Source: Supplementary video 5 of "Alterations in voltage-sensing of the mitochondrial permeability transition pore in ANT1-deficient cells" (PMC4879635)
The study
The authors use live imaging of cultured human skin fibroblasts (from a patient lacking ANT1, her heterozygous mother and healthy controls) and mouse C2C12 cells to ask whether ANT1 affects the opening of a pore in the inner mitochondrial membrane under stress.

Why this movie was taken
It is most likely the example of a control human fibroblast treated with 1 mM hydrogen peroxide, an oxidant, with glucose present. The match rests on the order in which the text cites the movies; the frames carry no label, so the cell type and treatment are not certain. Single greyscale panel. The signal is most likely mito-DsRed2, a red fluorescent protein targeted to mitochondria. Wide-field epifluorescence at 34 °C, 60x lens; each frame should be a mean projection of 16 planes 0.8 µm apart, about 0.1 µm per pixel by the methods. Experiments lasted up to 4 h; the frame interval and the moment of drug addition are not given.

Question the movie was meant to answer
Does the appearance of the mitochondria change during the treatment and, if so, how and when?

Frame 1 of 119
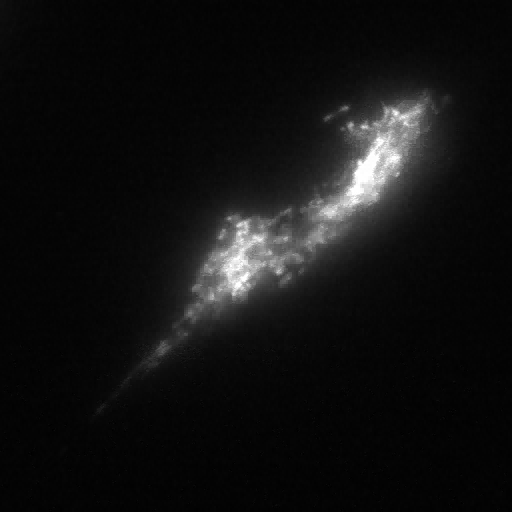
A single spindle-shaped cell, probably a control human fibroblast, is shown by its mitochondria alone. Mito-DsRed2 is most likely the label. It is imported into the matrix, so it reports the shape of the matrix compartment rather than membrane potential. The inner membrane around that matrix normally holds the proton gradient that drives ATP synthesis, and ANT1 sits in it, exchanging matrix ATP for cytosolic ADP. In other work, oxidants such as hydrogen peroxide, together with matrix calcium, favour opening of the permeability transition pore. Solutes and water then enter, the potential collapses and the matrix can swell, turning rods into spheres. The experiment asks whether that happens here, and when.

At this moment the mitochondria still have elongated profiles: short rods and bent tubules are resolved at the edges of the cell body, and a separate rod lies beside one end. They crowd into two dense masses, where overlap in the projection hides individual shapes, and extend in a thin file down the tapering process, as expected for organelles carried along microtubules. The dimmer zone between the masses may be the nucleus. I see no clear field of swollen spheres, and the matrix label remains confined. Some fragmentation may already exist, and whether peroxide is present yet is unknown.

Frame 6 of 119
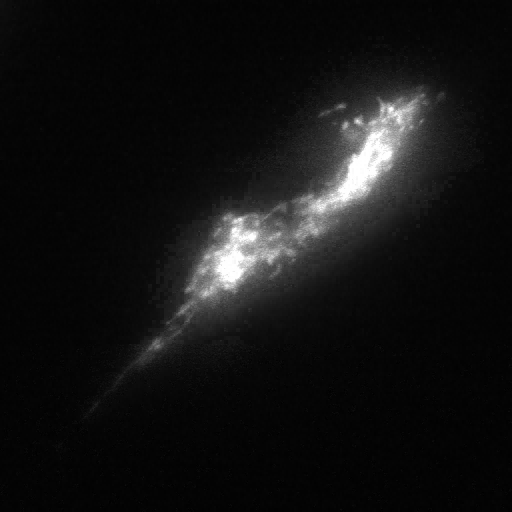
The mitochondria keep their tubular form over this interval while part of the population draws slightly closer together, so there is still no sign of the matrix swelling expected after sustained pore opening. Thin, continuous threads run along the base of the tapering process. Their chunkier look in the first frame was probably partly image compression, which weakens my hint of existing fragmentation there. The detached rod beside the far end also stays a rod.

The mitochondria along one flank of the mass nearer the process move inward, narrowing that mass by about 4%, and both dense masses brighten. Narrowing explains this only in part: the far mass brightens without getting narrower, and the total light from the cell rises by about an eighth, whereas gathering the same organelles would only redistribute it. The isolated rod does not brighten with the masses, so a general rise in matrix label through new import is unlikely. The cause therefore stays open; thickening of the cell body and focus may both contribute. A faint rounded patch appears beneath the small mitochondria near the far end; it could be out-of-focus organelles or a small cell protrusion, and one patch is not evidence of swelling. The haze around the cell rises with the masses, so it does not show matrix protein leaking out.

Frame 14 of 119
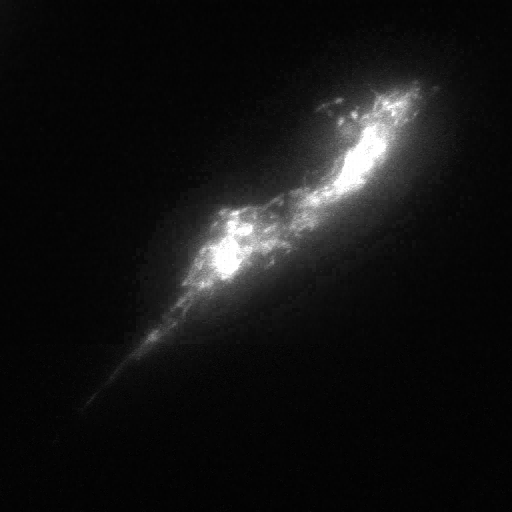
The mitochondria remain largely tubular and keep their arrangement, so the matrix still shows no generalised swelling. A thin mitochondrion continues to arch along the edge of the probable nucleus, and threads persist down the tapering process. Both would be expected to shorten or bead if the network were breaking up widely. The small bodies near the far end look compact, but they were already so, and they have not enlarged.

The two dense masses brighten further, and mitochondria within them become harder to separate. Neither mass narrows further, so continued crowding is not shown; the cell may be thickening, or the focus or light collection may be changing. Midway, the arching mitochondrion and the detached rod fade and then reappear in the same places, which points to focus rather than fission and re-fusion. The faint rounded patch therefore remains most likely out-of-focus material. None of this excludes brief pore opening or a loss of potential, because retained mito-DsRed2 reports neither directly.

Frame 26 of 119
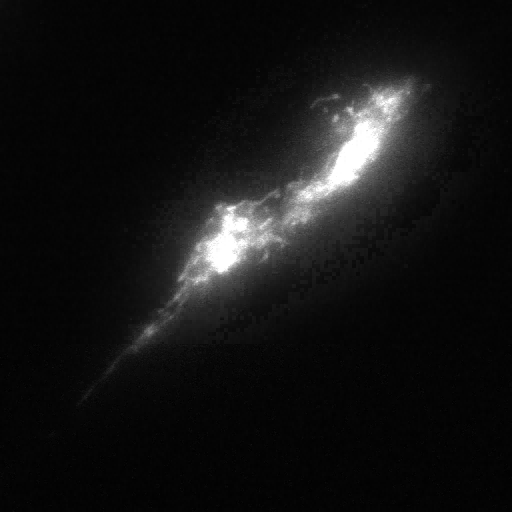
The mitochondria remain in their tubular state, with no sign of generalised matrix swelling or network breakup. The mitochondrion arching over the probable nucleus and the detached one near the far end again fade midway, then return as thin, continuous curved profiles. Fission would leave separate pieces and swelling would leave wider bodies, so this second recovery strengthens the case for focus drift and correction. With the sharper focus, a small round body is also resolved close beside the detached mitochondrion, as a separate organelle. The rounded patch stands out while focus is poorer and is less distinct once the thin tubules sharpen, which favours out-of-focus organelles over a protrusion. The small compact bodies beside it have not clearly enlarged.

The two dense masses keep their positions relative to the process and the nucleus, and the whole cell shifts together, as sample drift would produce. They brighten little beyond the focus-related variation, so whatever raised their signal earlier has probably slowed. If peroxide is already present, these mitochondria are so far keeping their matrix volume and shape, at least where individual ones can be resolved.

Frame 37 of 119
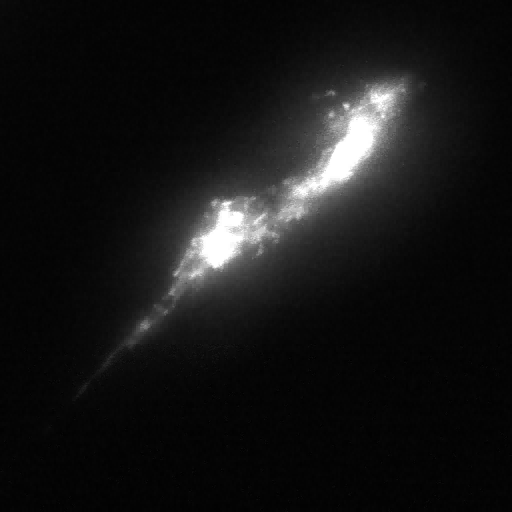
The mitochondria hold their tubular form for nearly all of this interval, so if peroxide is present, the matrix has still not swollen visibly. The thin mitochondrion arching over the probable nucleus and the detached one near the far end stay continuous and keep their curvature until just before the current frame.

Only at the end do both appear interrupted: the detached mitochondrion is reduced mainly to a short bright piece, and the arch to faint segments. Fragmentation could begin this way, through fission or matrix constriction. But the change is abrupt and coincides with coarser image compression, like the chunkiness of the first frame, so it does not yet establish breakup. Persistent separate pieces would support it.

The two compact bodies beside the far mass stand out slightly more without clearly enlarging, and the dense masses keep their arrangement. The label remains mitochondrial, with no clear sign of matrix protein being released.

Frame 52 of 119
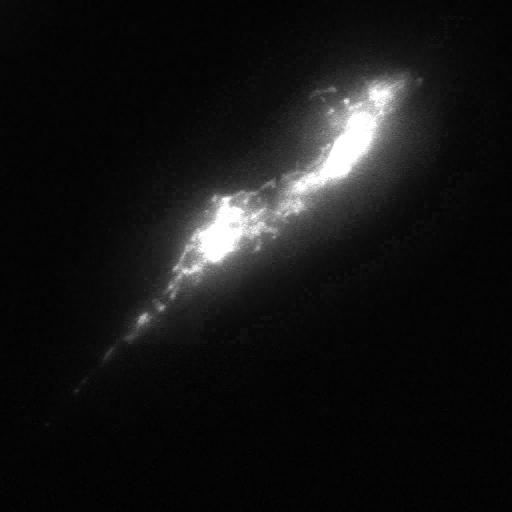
The mitochondria in the tapering process begin to break into separate pieces at the end of this interval, while those elsewhere stay tubular. Short rods and dots separated by gaps now stand where a continuous line ran before. Sharper focus does not explain this well: when the image sharpens late on, the process first shows an almost continuous line, as it also did in earlier well-focused frames, and the gaps then deepen over the next few frames at steady focus. Fission, or shortening of tubules along their length, is therefore more likely, and it starts where the mitochondria lie in a thin file.

The breakup suspected elsewhere has not happened. The arch over the probable nucleus and the detached mitochondrion stay faint or missing through most of the interval, then return together in a single frame as thin, curved profiles in their old positions. Fission followed by re-fusion would hardly restore both shapes at once, so their interruption was most likely loss of focus.

Neither the returning tubules nor the compact bodies near the far end have widened, so visible mitochondria show no swelling of the kind expected from sustained pore opening. The dense masses still hide their contents.

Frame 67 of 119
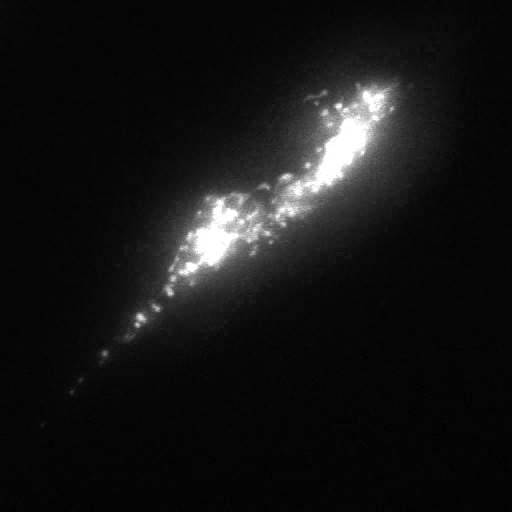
The mitochondria are now changing from tubules to short, rounded bodies across much of the cell, a shape change that lasts. The gaps in the tapering process persist and widen: a slender rod there contracts early into a compact spot, becoming brighter as it shortens. Bead-like bodies then appear and stay along the flank of the far mass, and by the end separate globules are widespread, including around the probable nucleus. The last step is the fastest. Focus on the detached mitochondrion is steady through most of the interval, so focus alone cannot account for the beads.

Fission alone would leave shorter pieces of similar width. Many of these bodies look rounder and broader than the old threads, so matrix swelling, possibly after pore opening, may contribute. Loss of potential is an equally good explanation: in other cells, uncoupled mitochondria shorten along their length into spheroids without fission and without typical matrix swelling (PMC5762872). Brightness and blur make the true width uncertain. The response is uneven: the detached mitochondrion stays thin and merely kinks. The label remains in discrete bodies, so there is no clear sign of widespread matrix release.

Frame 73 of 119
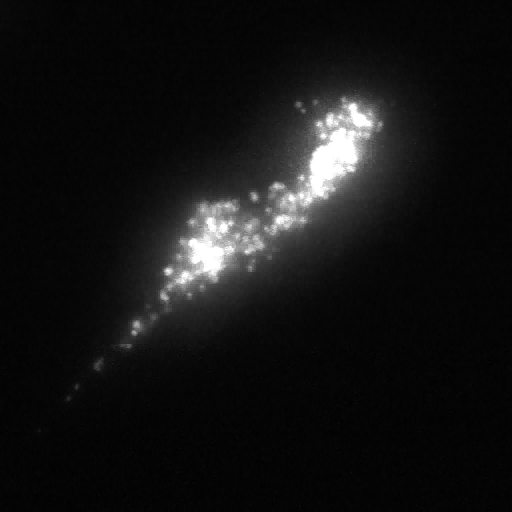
The mitochondria complete their change from tubules to spheres, and the detached mitochondrion now joins in. It was a thin, kinked thread in the previous frame; one frame later it is two round bodies, which persist. The small round body that already lay beside the thread stays separate, so three bodies now sit together there. The last arched piece by the probable nucleus likewise rounds into a globule. Globules become more distinct until about frame 70, then change little, so this step was abrupt and shared across the cell, as expected if a common stress crossed a threshold.

The two new spheres are wider than the parent thread, which fits matrix swelling after pore opening. However, a tubule shortening into spheres also gets wider without gaining volume, and the neighbouring small body does not visibly widen through the step, so swelling is possible but not shown. The spheres together carry roughly as much label as the thread did, so much of the matrix protein is retained.

The mitochondrial population also shortens along the cell by about 9%, mainly because its far end draws in and loses its pointed tip. The cell edge is probably retracting there, although its outline is not labelled. Smaller movements reach the process too, so part of the shift is a drift of the whole cell.

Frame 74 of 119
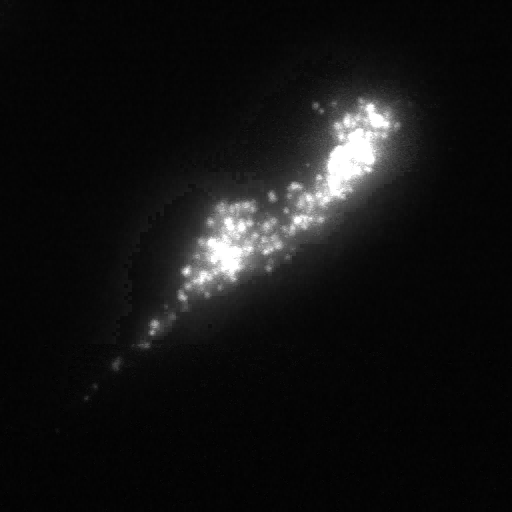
The mitochondria stay in their fragmented, spherical state, with no new shape change in this single step. The whole population jumps sideways together by almost 2 µm: the two spheres left by the detached mitochondrion and their small neighbour, the globule beside the probable nucleus and the last spots in the tapering process all shift by nearly the same amount and keep their spacing. Motor-driven transport or cell retraction would move them by different amounts, so the sample or stage most likely moved. The dish may have been handled here, but nothing shows whether anything was added.

The spheres look slightly better separated, mainly because the image is less blocky, and they have not clearly widened. No neighbours have visibly rejoined into tubules, and the mito-DsRed2 label, if that is what it is, still sits in discrete bodies. The rounding therefore persists through the shift, but one frame cannot show whether it is reversible.

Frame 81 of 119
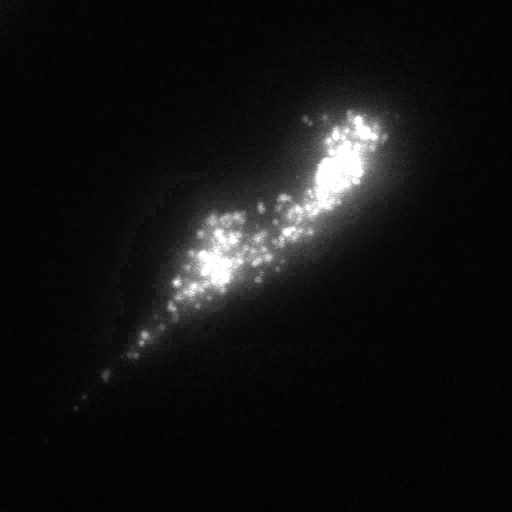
The mitochondria have settled into a stable spherical state: over these seven frames the globules neither rejoin into tubules nor clearly enlarge. The globule beside the probable nucleus and the spots along the tapering process keep their identity and nearly the same spacing while the whole cell drifts gradually along its own length. Beside the far end, the two spheres left by the detached mitochondrion also persist; one of them and its small neighbour come slightly closer together without merging. If the matrix swelled, most of that swelling was probably complete by the end of the abrupt step.

The lack of visible rejoining, and the scarcity of independent movement, suggest that mitochondrial dynamics are low. In other cell types, depolarisation disturbs fusion, and hydrogen peroxide triggers cleavage of the inner-membrane fusion protein OPA1 by OMA1, with fragmentation (PMC6272060). A shortage of ATP would also slow motor transport. Either could hold these globules apart and in place, but this label measures neither potential nor ATP, and the interval may be too short to catch slow recovery.

Matrix label remains in discrete bodies, so widespread rupture of the inner membrane is not apparent.

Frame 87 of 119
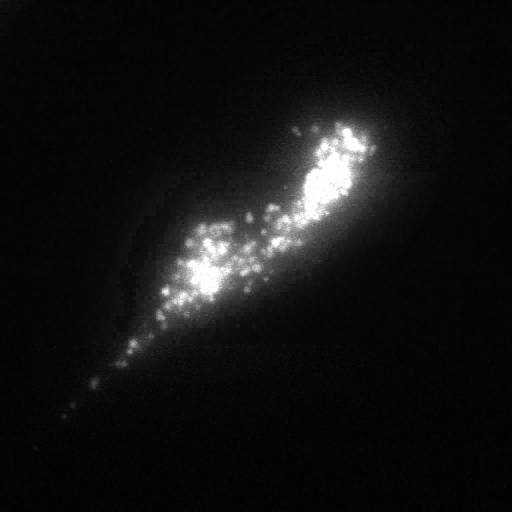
The mitochondria remain fragmented and rounded, with no visible recovery of tubules and no clear further swelling. The globule beside the probable nucleus and the spots in the tapering process persist at almost the same spacing while the whole cell drifts steadily. This extends the low-dynamics state: fusion and transport are probably both weak, though potential and ATP are still unmeasured.

Movement is not completely absent. One sphere left by the detached mitochondrion and its small neighbour now touch, having approached through the interval, but they can still be told apart and do not draw out into a tubule. Contact without merging is what blocked fusion would look like, although the label cannot show whether their membranes have joined.

The diffuse signal around the cell body stays level, and the globules do not dim. There is thus no sign that mito-DsRed2 is escaping into the cytosol, as rupture or severe permeabilisation of the inner membrane would allow.

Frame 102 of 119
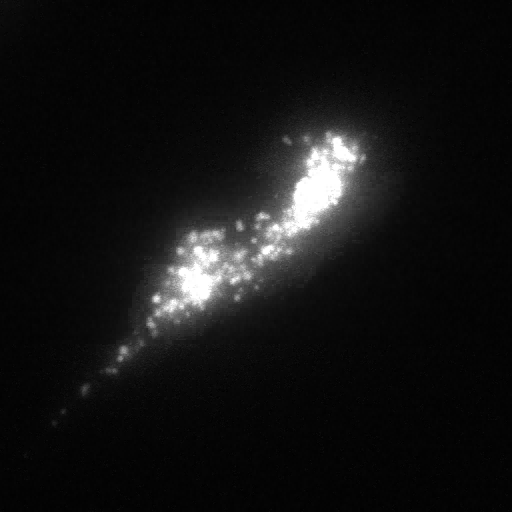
The mitochondria remain arrested as separate globules, with no return to tubules, no further swelling and no clear loss of matrix protein. The two spheres left by the detached mitochondrion, the small body touching one of them, the globule beside the probable nucleus and the spots along the process all persist, drifting together ever more slowly with almost unchanged spacing. The touching pair stays a pair, without merging into one rod. The longer this holds, the less likely it is that the rounding was a brief, readily reversed response. A sustained loss of potential or ATP could explain it, but neither is measured.

Diffuse signal around the cell body hardly rises and forms a smooth halo. The globules do not dim, and the process stays dark between its spots, where freely diffusing protein should have spread. Out-of-focus light from the dense masses explains the halo most simply. Pore opening could still have occurred, since it admits only small solutes and would leave mito-DsRed2 inside unless membranes ruptured.

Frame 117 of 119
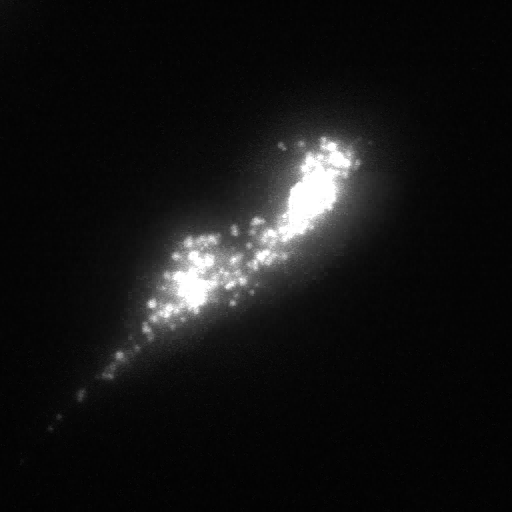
The mitochondria do not visibly change again: they stay as separate globules to nearly the end of the movie, without forming tubules, enlarging or releasing their label. The spheres left by the detached mitochondrion, the small body touching one of them, the globule beside the probable nucleus and the spots along the process drift together at nearly fixed spacing. The globules neither travel nor wander freely, so they are probably still held by the cytoskeleton or a stiff cytoplasm while motor transport is weak. The file of spots along the process also keeps its length, so the process has not obviously collapsed.

The diffuse signal remains a smooth halo around the dense masses while the globules stay bright, which again favours out-of-focus light over leakage.

The movie therefore shows a largely one-way change: tubules persisted, fragmented first in the process, rounded abruptly by about frame 73, then stayed arrested. This fits a stress threshold such as pore opening, but shape alone cannot separate that from depolarisation-driven rounding or fragmentation.

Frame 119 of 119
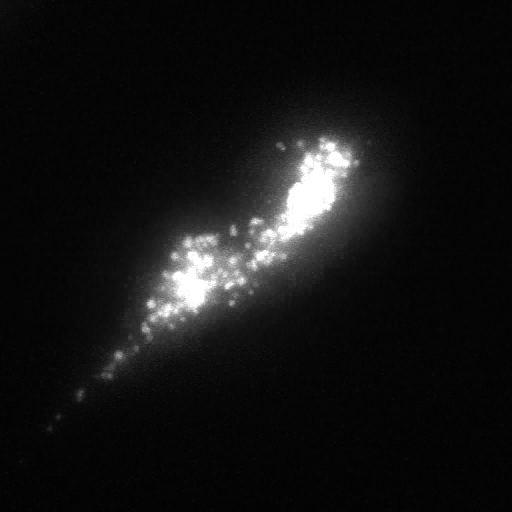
The mitochondria end the movie as they were two frames ago, as separate round bodies that keep their label, with no late recovery or rupture. The two spheres left by the detached mitochondrion with their small neighbour, the globule beside the probable nucleus and the spots along the process move only with the slight drift of the whole cell. The small differences in their sharpness are no larger than the flicker between neighbouring frames.

The arrested state therefore lasts from about frame 73 to the end, over a third of the recorded frames, so fusion did not visibly rebuild the network in that time. It does not prove that the damage is irreversible or that the cell is dead: the stress may still be present, and the movie stops here. Whether pore opening caused the rounding would need a potential-sensitive dye or a pore inhibitor such as cyclosporin A, and an untreated cell under the same light would be needed to exclude damage from imaging itself. ANT1's part can only be judged against cells lacking it.

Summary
Mito-DsRed2, the probable label, marks the mitochondrial matrix in what is probably a control fibroblast. Mitochondrial shape reflects fission, fusion, cytoskeletal attachment and matrix volume; oxidants can disturb all of these. From frame 1 to about frame 37 the mitochondria stayed tubular. The dense masses brightened, for a reason the movie leaves open, since total light rose too and slight narrowing explains little of it. Between frames 48 and 52 gaps opened along the tapering process at steady focus, and they widened afterwards. By frame 67 globules were widespread, and by frame 73 the remaining resolved tubules, including the detached mitochondrion, had become round bodies. During this step the mitochondrial population shortened along the cell by about 9%, mostly at the far end, which became blunter. From frame 73 to frame 119 the globules neither rejoined into tubules nor clearly enlarged; they nearly kept their spacing while the whole cell drifted, and retained much of their label. A stress threshold, such as pore opening with matrix swelling, could explain this, as could depolarisation with fission or with shortening of tubules into spheroids. Frame interval is unknown, so durations cannot be given in minutes.

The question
Yes, the mitochondria change from tubules to separate round bodies. The movie answers whether, how and in what order clearly, but when only partly. Frames 1 and 26 show the tubular state, 48 to 67 the fragmentation, 67 to 73 the abrupt completion, and 87 and 119 its persistence. Without the frame interval or the moment of drug addition, the delay after treatment cannot be measured. The cause is not answered: shape alone does not separate pore opening from depolarisation, and swelling is not shown, because the threads are too thin for a volume measurement and one small body that was already round did not widen. In other cells, uncoupling alone rounds mitochondria without fission or typical matrix swelling (PMC5762872), and illumination of red mitochondrial dyes beads the mitochondria of human fibroblasts, reversibly (PMC11853634), so light damage is also open. Supplementary videos 1, 2 and 7 of the same paper show tubules giving way to similar spheres, in video 2 within about two frames, but their treatments are not identified here. With one cell of uncertain treatment and no matched control, the movie says nothing about ANT1.

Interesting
First, mitochondria respond unevenly: those in the process show gaps by frame 52, whereas the detached mitochondrion stays thin until after frame 67. Local calcium, antioxidant capacity or connectivity may set individual thresholds. I am fairly sure of the order, because the gaps deepened while the detached thread stayed in focus. Imaging potential and matrix calcium in single mitochondria across many cells would test the reason.

Second, the detached mitochondrion goes from a kinked thread to two round bodies within one frame interval, beside a small body that was already separate. This could be pearling, in which a tubule beads under membrane tension or osmotic load, fission, or collapse of the supports that keep a tubule long. The outcome is clear; the mechanism is a guess. Faster imaging with an outer-membrane marker, with and without Drp1 inhibition, would distinguish them.

Third, most globules keep nearly fixed spacing after frame 73, suggesting halted transport and perhaps a stiff cytoplasm. The exception is one sphere of the detached mitochondrion and its small neighbour, which come into contact by frame 87 yet never form a tubule, as blocked fusion would predict. I am fairly sure of the near-arrest, not its cause. ATP sensors, microtubule imaging, tracer-particle diffusion, a matrix photoactivation test of fusion and oxidant washout would test it.

